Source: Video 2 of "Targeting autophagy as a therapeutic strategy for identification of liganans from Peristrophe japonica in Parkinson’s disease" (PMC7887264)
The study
The authors isolate three lignans from the plant, justicidin A (JA), B and C, and test what they do to autophagy, mitochondria and cell survival in cultured cells, C. elegans and rats.

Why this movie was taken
It is part of the tests of whether these compounds affect the handling of mitochondria. Living PC-12 cells (rat pheochromocytoma line), transiently transfected with mito-QC (mCherry-GFP-FIS1 101-152), are filmed during treatment with JA. Mito-QC places a tandem red (mCherry) and green (GFP) tag on mitochondria. GFP is quenched in acidic compartments such as lysosomes while mCherry is not, so overlap of the two looks green to yellow, depending on their balance, and tag in acidic compartments looks red only. Single merged panel, 31 frames. JA dose, time of addition, frame interval and scale are not given for this movie, and no clock or scale bar is visible in the frames seen.

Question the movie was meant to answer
Does the green and red mito-QC signal change over time in cells treated with JA, and if so, how and where?

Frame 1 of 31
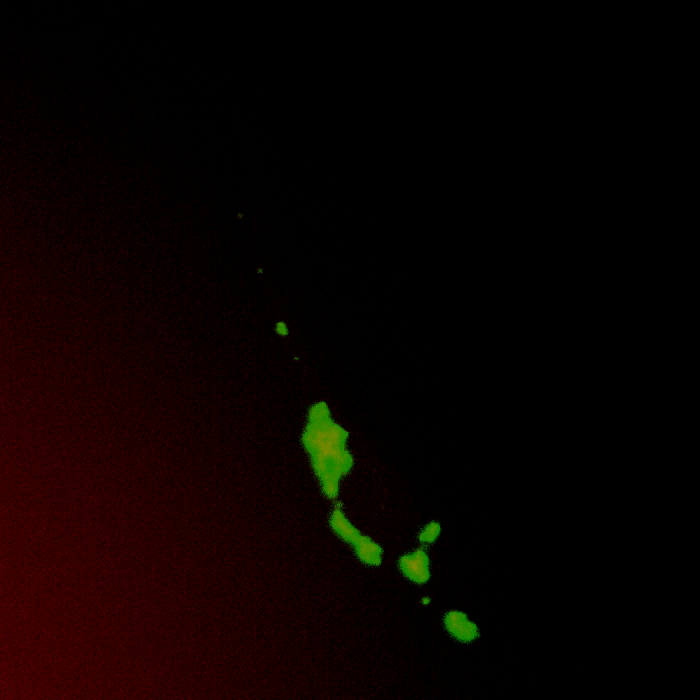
Mitochondria in a living PC-12 cell carry mito-QC on their outer membrane, where the FIS1 tail anchors mCherry and GFP facing the cytosol. At that near-neutral pH both fluoresce. When a cell removes a mitochondrion by mitophagy, an autophagosome encloses it and fuses with a lysosome; acid then quenches GFP while mCherry persists, so mCherry-only puncta report delivery to an acidic compartment (PMC6961211). The experiment asks whether JA shifts mitochondria along this route.

At this point the tagged mitochondria lie almost entirely outside acidic compartments: every distinct body keeps strong GFP. Two or three very faint mCherry specks lie beside the large cluster. They could be mitolysosomes that predate the movie, but trace GFP at or next to the clearest one also allows small, dim mitochondria. The cores of the larger bodies show relatively more mCherry, but GFP persists there near its display ceiling, so thicker or stacked mitochondria could explain this as well as early acidification.

The mitochondria form a large irregular cluster, a necked elongated body beside it and several separate rounded ones, with tiny spots continuing the line. This file probably follows a thin process or cell edge, though no cell outline is visible. Some may already be fragmented, but one frame cannot separate fission from crowding or links out of focus. The broad mCherry-channel haze to one side lacks organelle structure and is probably background, not lysosomal tag. Because JA's addition time is unknown, this may not be an untreated baseline.

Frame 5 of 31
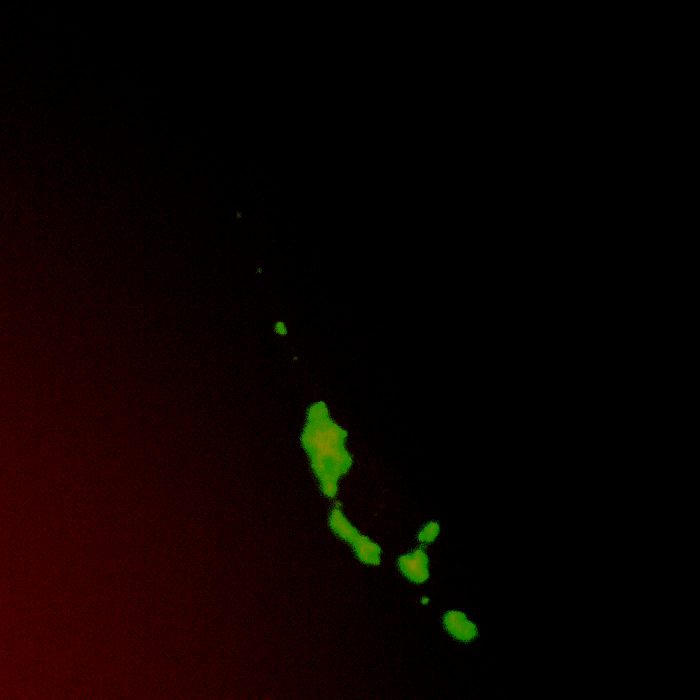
The mitochondria keep their tag outside strongly acidic compartments over these frames. Every body present at the start is still there with unchanged GFP, and none has become an mCherry-only punctum. mCherry in the bodies rises by roughly a tenth at most, too little to call acidification while GFP holds. The faint mCherry specks beside the cluster stay at the same places throughout, so they are real structures rather than noise, but they neither multiply nor brighten beyond their flicker. They therefore show no new delivery to lysosomes.

The network is also still: no body divides, fuses or travels relative to its neighbours, and all share the same tiny drift. Either the interval is short compared with mitochondrial remodelling, or these mitochondria are tethered or crowded in place; without a frame interval the movie cannot say which. Faint tagged bridges persist between the cluster and the elongated body, and between the compact body and the small oval one, so some that I called separate may be joined by thin or out-of-focus necks. Any JA effect on delivery to lysosomes is not yet visible here.

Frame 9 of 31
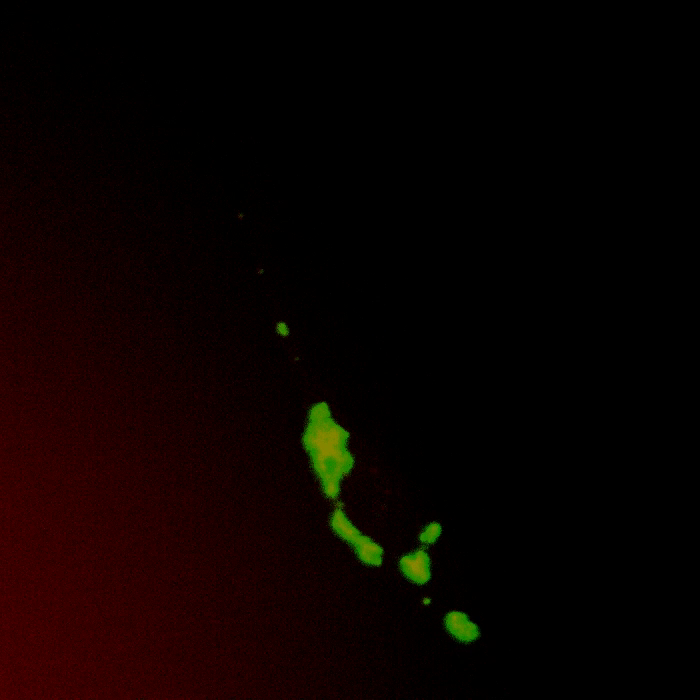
MCherry signal now rises in all the tagged mitochondria while their GFP holds steady and the organelles themselves stay put. Over these four frames mCherry gains about a fifth, mostly after one small step at the start. The mCherry-rich core of the large cluster broadens, and the compact, elongated and oval bodies follow. The tiny spots farther along the line gain a little too; their GFP flickers without a clear loss.

Acid delivery should remove GFP, and mitophagy would be expected to convert mitochondria one at a time, as each autophagosome meets a lysosome. Here the bodies shift together and GFP does not fall, even at the dim rims where display clipping cannot hide a loss. That argues against both acidification and GFP bleaching as the main cause. More visible mCherry throughout the cell fits better, whether from fluorophore maturation or from changing illumination or display scaling. The cluster keeps its GFP-richer patch and the faint bridges persist, so there is no visible fission or engulfment, and the shift cannot be credited to JA.

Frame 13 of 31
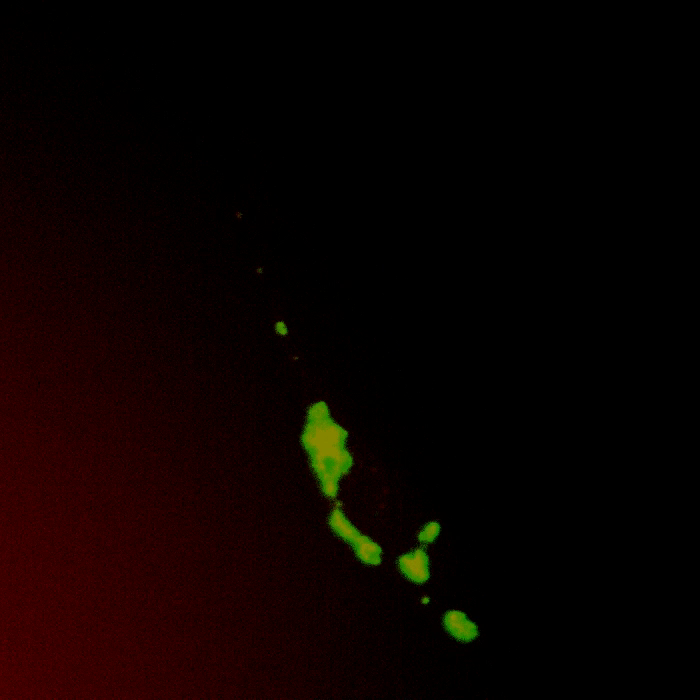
The mitochondria continue their shared rise in mCherry without moving, dividing or merging, and again without losing GFP. The mCherry-richer core of the large cluster widens and becomes more even, while the compact, elongated and oval bodies and the spots farther along the line also gain. GFP stays at every rim and in the cluster's GFP-richer patch, so none of these bodies has clearly entered an acidic compartment. Such gradual, parallel change with steady GFP fits a cell-wide or imaging cause better than mitochondria being engulfed one by one or GFP being bleached.

The three mCherry specks beside the cluster are now recognisable without averaging and keep their places. They could be small mitolysosomes, though autofluorescent lysosomes or dim mitochondria remain possible, since a trace of GFP persists at or beside the clearest one. They strengthen only about as much as the small GFP-bearing spots and do not multiply, so they show no new delivery under JA.

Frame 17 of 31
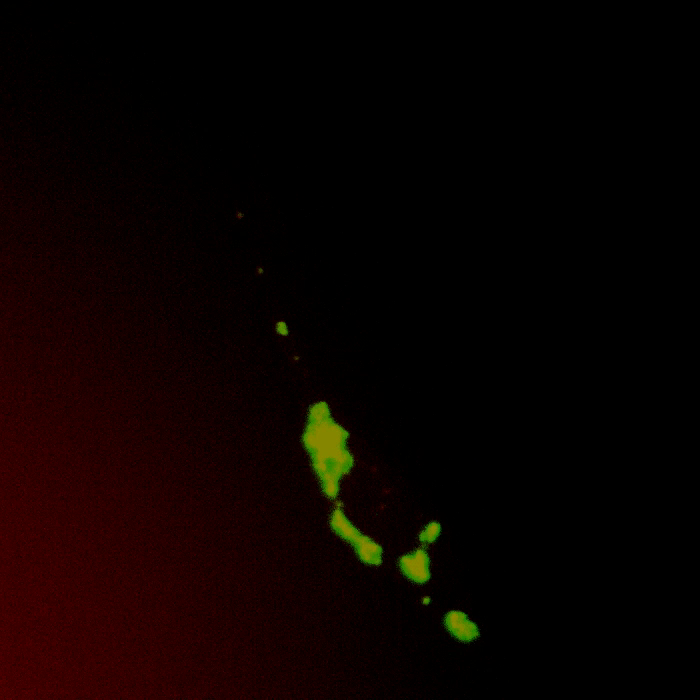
MCherry continues to rise across all the larger mitochondria in parallel, and none of them has visibly entered an acidic compartment. The cluster's mCherry-richer core becomes broader and more uniform, shrinking its GFP-richer patch, and the compact, elongated and oval bodies follow. All keep their GFP, and the links between neighbours persist without division or engulfment.

The specks beside the cluster hold their positions and are now about twice as bright in mCherry as at the start. So are the tiny spots farther along the line, whose GFP does not fall. If the specks are mitolysosomes they could be accumulating tag, but GFP-bearing spots brighten by the same factor, so one shared cause is the simpler reading, perhaps fluorophore maturation, illumination or display scaling. A focus change is less likely because GFP edges stay equally sharp. No mitochondrion is seen supplying the specks, so delivery under JA remains undemonstrated.

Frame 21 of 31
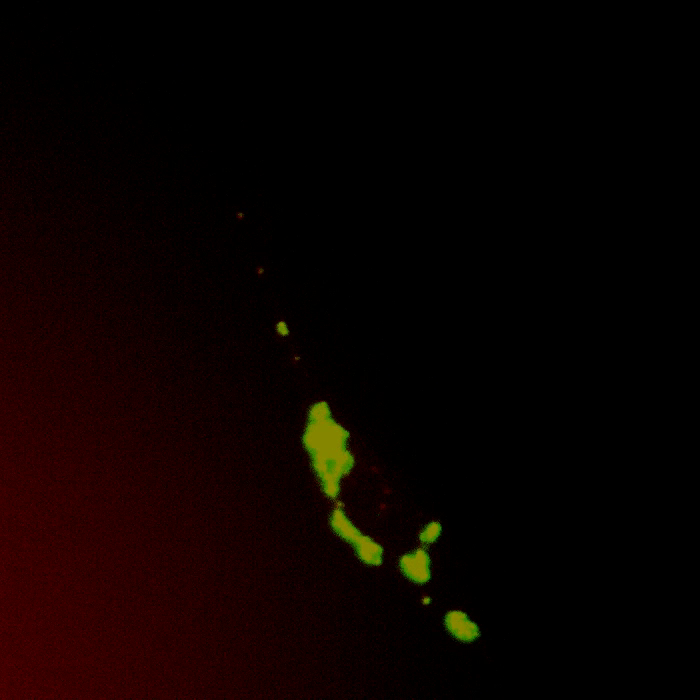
The rise in mCherry now shows plainly in the smallest tagged bodies too, still without any mitochondrion clearly passing into an acidic compartment. The small round body beyond the cluster changes from mostly GFP to a mixed signal, the dot beside the oval body follows, and mCherry comes to exceed GFP in the two farthest spots. Those spots are real and keep their GFP, so their change reflects added mCherry signal, not quenching by acid, and it comes in step with everything else.

The larger bodies' cores are evening out into a flat plateau, probably display clipping, so their balance may no longer report further change. GFP persists at the rims and in the cluster's shrinking GFP-richer patch.

The three specks beside the cluster stay in place, now roughly three times as bright in mCherry as at the start, much like the farthest spots. They could be stationary mitolysosomes accumulating tag, but no mitochondrion is seen dividing, being engulfed or supplying them, and a cell-wide or imaging cause still fits the parallel change better than JA-driven mitophagy.

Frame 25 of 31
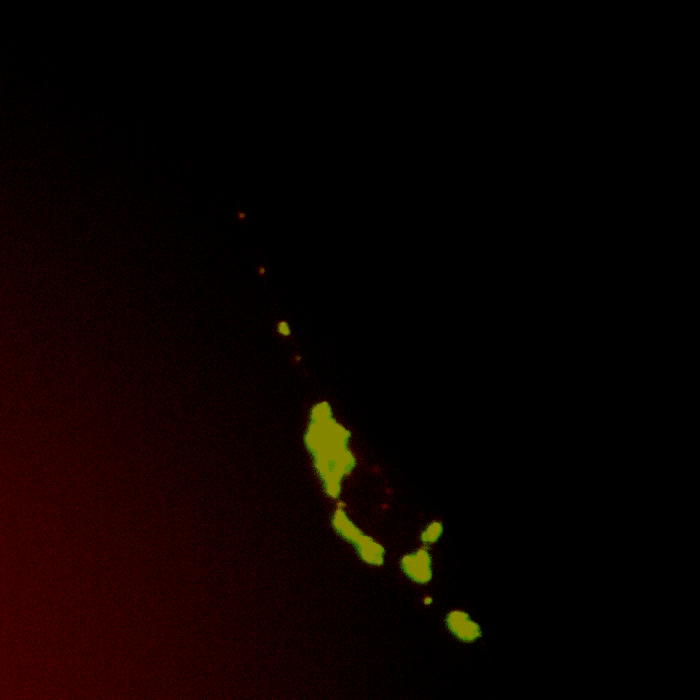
MCherry keeps rising on mitochondria that stay intact and stationary, while GFP is not lost. mCherry spreads outward into the GFP-richer rims and fills much of the cluster's remaining patch, yet the bodies' GFP outlines keep their area and the dim rims keep their brightness, where quenching or bleaching would have shown. The rims are therefore simply where mCherry had been too dim to show.

The mCherry haze dims slightly instead of brightening, which rules out a simple gain applied to the whole channel; a display rescaled as the background falls, or mCherry maturation, remains possible, and clipping limits any reading of the cores.

The small round body, nearby dot and inter-mitochondrial bridge join the shift, and the farthest spots gain mCherry while keeping GFP. A very faint mCherry tail begins to show beyond the end body, continuing the line. The three specks beside the cluster strengthen in place by the same factor as the GFP-bearing spots. They could be mitolysosomes, but no mitochondrion is seen dividing, being engulfed or feeding them, so delivery under JA remains unproven.

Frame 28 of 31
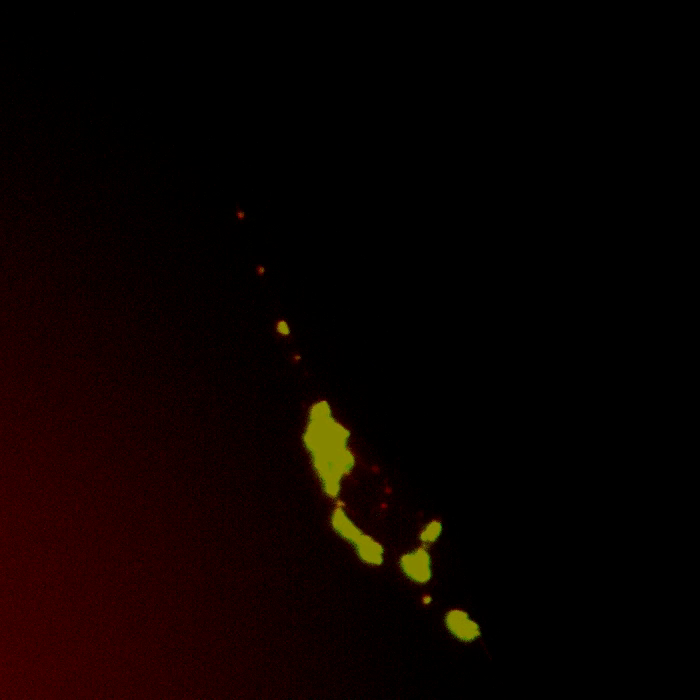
The mitochondria stay in place and intact while mCherry signal continues to gain on GFP. mCherry has nearly filled the cluster's last GFP-richer patch and covers more of the rims, and a faint mCherry fringe now lies just outside the GFP outline of several bodies. Those outlines do not shrink and the background haze dims by about a twentieth, so mCherry from the tagged structures rises relative to its surroundings; maturation or display rescaling could do this, and blur from brighter mCherry could make the fringe.

Dim parts of the network now become visible. A fine mCherry tail runs outward from the end body along the line, and a faint thread reaches from the cluster toward the nearest speck. The tail is probably a thin mitochondrial tubule whose GFP is too weak to show, and it suggests that the mitochondria extend into a slender process.

The three specks become clearer in place, and a fainter one shows beside the small oval body. They remain mitolysosome candidates, but the two farthest spots brighten alike and still carry GFP. No mitochondrion is seen being engulfed or feeding the specks, so they may be existing structures becoming more visible, and JA-driven delivery remains unproven.

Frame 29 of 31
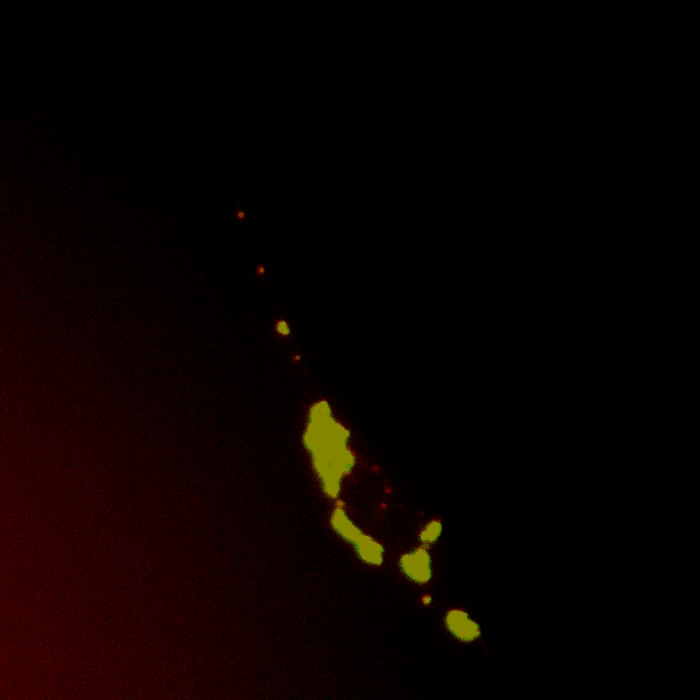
The mitochondria show no change in arrangement over this single frame step. Every tagged body keeps its shape, its neighbours and its GFP, the links between them persist, and none divides or is engulfed. The large cluster's last GFP-richer patch is now only a trace. The slow gain of mCherry on GFP is hidden by clipping in the cores, but it continues in structures dim enough to report it, the specks and the farthest spots.

The three mCherry specks beside the cluster stay in place, brighten slightly and do not multiply. If they are mitolysosomes, no new one forms here. The two farthest spots still have mixed centres with an mCherry fringe and brighten alongside them, so the specks are not singled out.

The structureless mCherry haze dims slightly while the tagged bodies do not. It therefore probably reflects background or bleaching rather than tag being moved within the cell, and says nothing about JA.

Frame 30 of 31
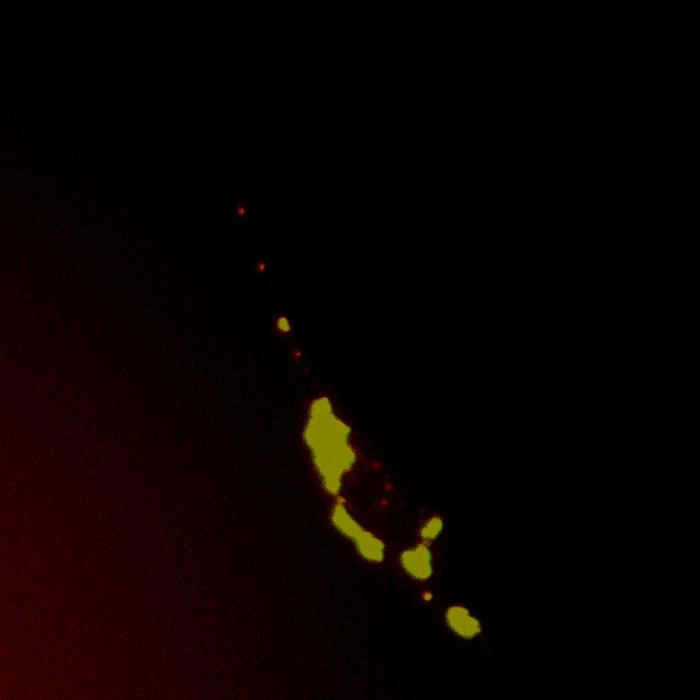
The mitochondria again remain intact and in place relative to one another; the small displacement they all share is probably drift of the cell or stage, not transport. mCherry still gains slightly on GFP: the GFP-richer trace at the cluster's edge is almost gone, leaving one small spot inside. The two farthest spots change only within flicker. The background haze falls by nearly a tenth in this one step while the tagged bodies keep their brightness, so background and tag are not changing together.

The three specks persist with almost no GFP, and the fainter one beside the oval body is now distinct. The faint mCherry thread from the cluster toward the nearest speck also persists, as does the tail beyond the end body. The thread weakens the mitolysosome reading, because the specks could be swellings on thin mitochondrial tubules whose GFP is too dim to show. No engulfment or new delivery is seen, so JA-driven mitophagy remains unproven.

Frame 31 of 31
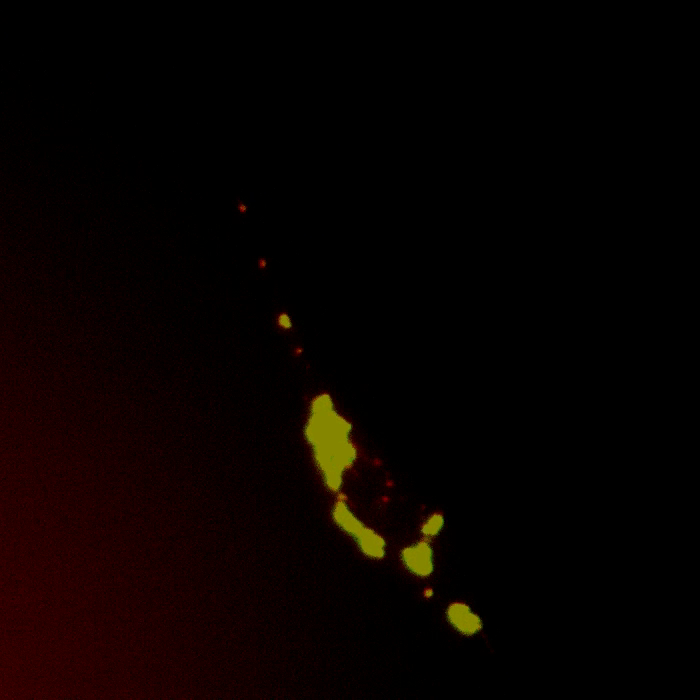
The mitochondria end the movie intact and in the same arrangement. Over this last step only a drift shared by every body is visible, with no division, engulfment or transport. The mCherry balance looks level in the larger bodies because they are clipped; several dimmer structures still gain, while the background haze again falls by nearly a tenth.

The three mCherry specks and the faint one beside the oval body move only with the cell. The thread toward the nearest speck also persists, keeping thin, dim mitochondrial tubules as plausible as stationary mitolysosomes.

Across the movie, mCherry rose about five- to sevenfold in the three specks and in tiny spots that kept their GFP, and GFP did not fall in any dim, unclipped structure. Mitophagy would more likely convert individual mitochondria at different times, with loss of GFP. The specks were present from the start and brightened in step with the rest, so new delivery to lysosomes is not shown, and without an untreated comparison the shift cannot be credited to JA.

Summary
Mito-QC places mCherry and GFP on the mitochondrial outer membrane. When mitophagy delivers a mitochondrion to a lysosome, acid quenches GFP and mCherry persists. At frame 1, the mitochondria in this PC-12 cell are GFP-dominated, with somewhat more mCherry in the thicker cores. From about frame 6, mCherry rises in every tagged body while GFP stays steady. By frame 21 the shift is plain in the small round body and the spots along the line, and by frames 29–31 nearly every larger body shows a flat, mixed signal, with only thin GFP-richer edges left. The larger bodies then look level because they are clipped; several dimmer structures still gain at the end.

The mitochondria do not visibly divide, fuse or get engulfed, and their GFP outlines keep their area. Three mCherry specks beside the large cluster are faintly present from frame 1, recognisable by frame 13 and clear by frames 21–31, always in place and with at most a trace of GFP. They brighten about five- to sevenfold, much as tiny spots that keep their GFP do. This shared rise suggests a cell-wide or imaging cause more than mitochondria being cleared one by one. Elapsed time is unknown.

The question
Partly. The signal does change: mCherry rises almost everywhere tagged, appearing to spread from cores to edges (compare frames 1, 13, 21 and 31), while GFP shows no fall in rims and tiny spots, where clipping cannot hide one. A loss within the brightest cores could be hidden. Increased mitophagy should produce new mCherry-only puncta by quenching GFP. Here the three main specks were already present, do not multiply, and gain no more than GFP-bearing spots; one fainter speck beside the oval body emerges late with the same general brightening. Specks could still be mitolysosomes, dim mitochondria or pre-existing lysosomes. Without an untreated comparison, a known JA addition time or a lysosomal marker, the movie does not show that JA caused the shift or that mitophagy increased.

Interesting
First, the mCherry specks stay fixed relative to the cluster, and a faint thread seems to join it to the nearest one (about frames 25–31). They could be tethered mitolysosomes or swellings on thin mitochondrial tubules; I have low confidence in either. A lysosomal dye, a matrix marker and bafilomycin, which dequenches GFP in mitolysosomes (PMC6961211), would discriminate.

Second, mCherry rises in near unison across separate bodies, by a similar factor in the dim ones, while GFP holds and the background haze falls by about a third, mostly late. I am confident of the shift but not its cause. GFP bleaching, refocusing and a pH fall alone fit poorly, because GFP neither dims nor blurs. In other work mCherry matures in two steps with half-times of about 17 and 30 minutes, slower than the about 6 minutes of superfolder GFP (PMC6548237), so maturation of recently made tag is possible. Changing illumination, or a display rescaled as the background falls, could also do it. Raw unclipped channels with fixed settings, vehicle-treated cells and blocked protein synthesis would test these.

Third, the mitochondria lie in a beaded line and hardly move relative to one another. A fine mCherry tail beyond the end body (faint from about frame 22, clear by frame 28) suggests that the line continues into a thin process. Either the movie is short, or the mitochondria are docked, crowded or in a stressed cell; which one is a guess. Timed imaging with a membrane marker, a membrane-potential dye and untreated cells could tell.

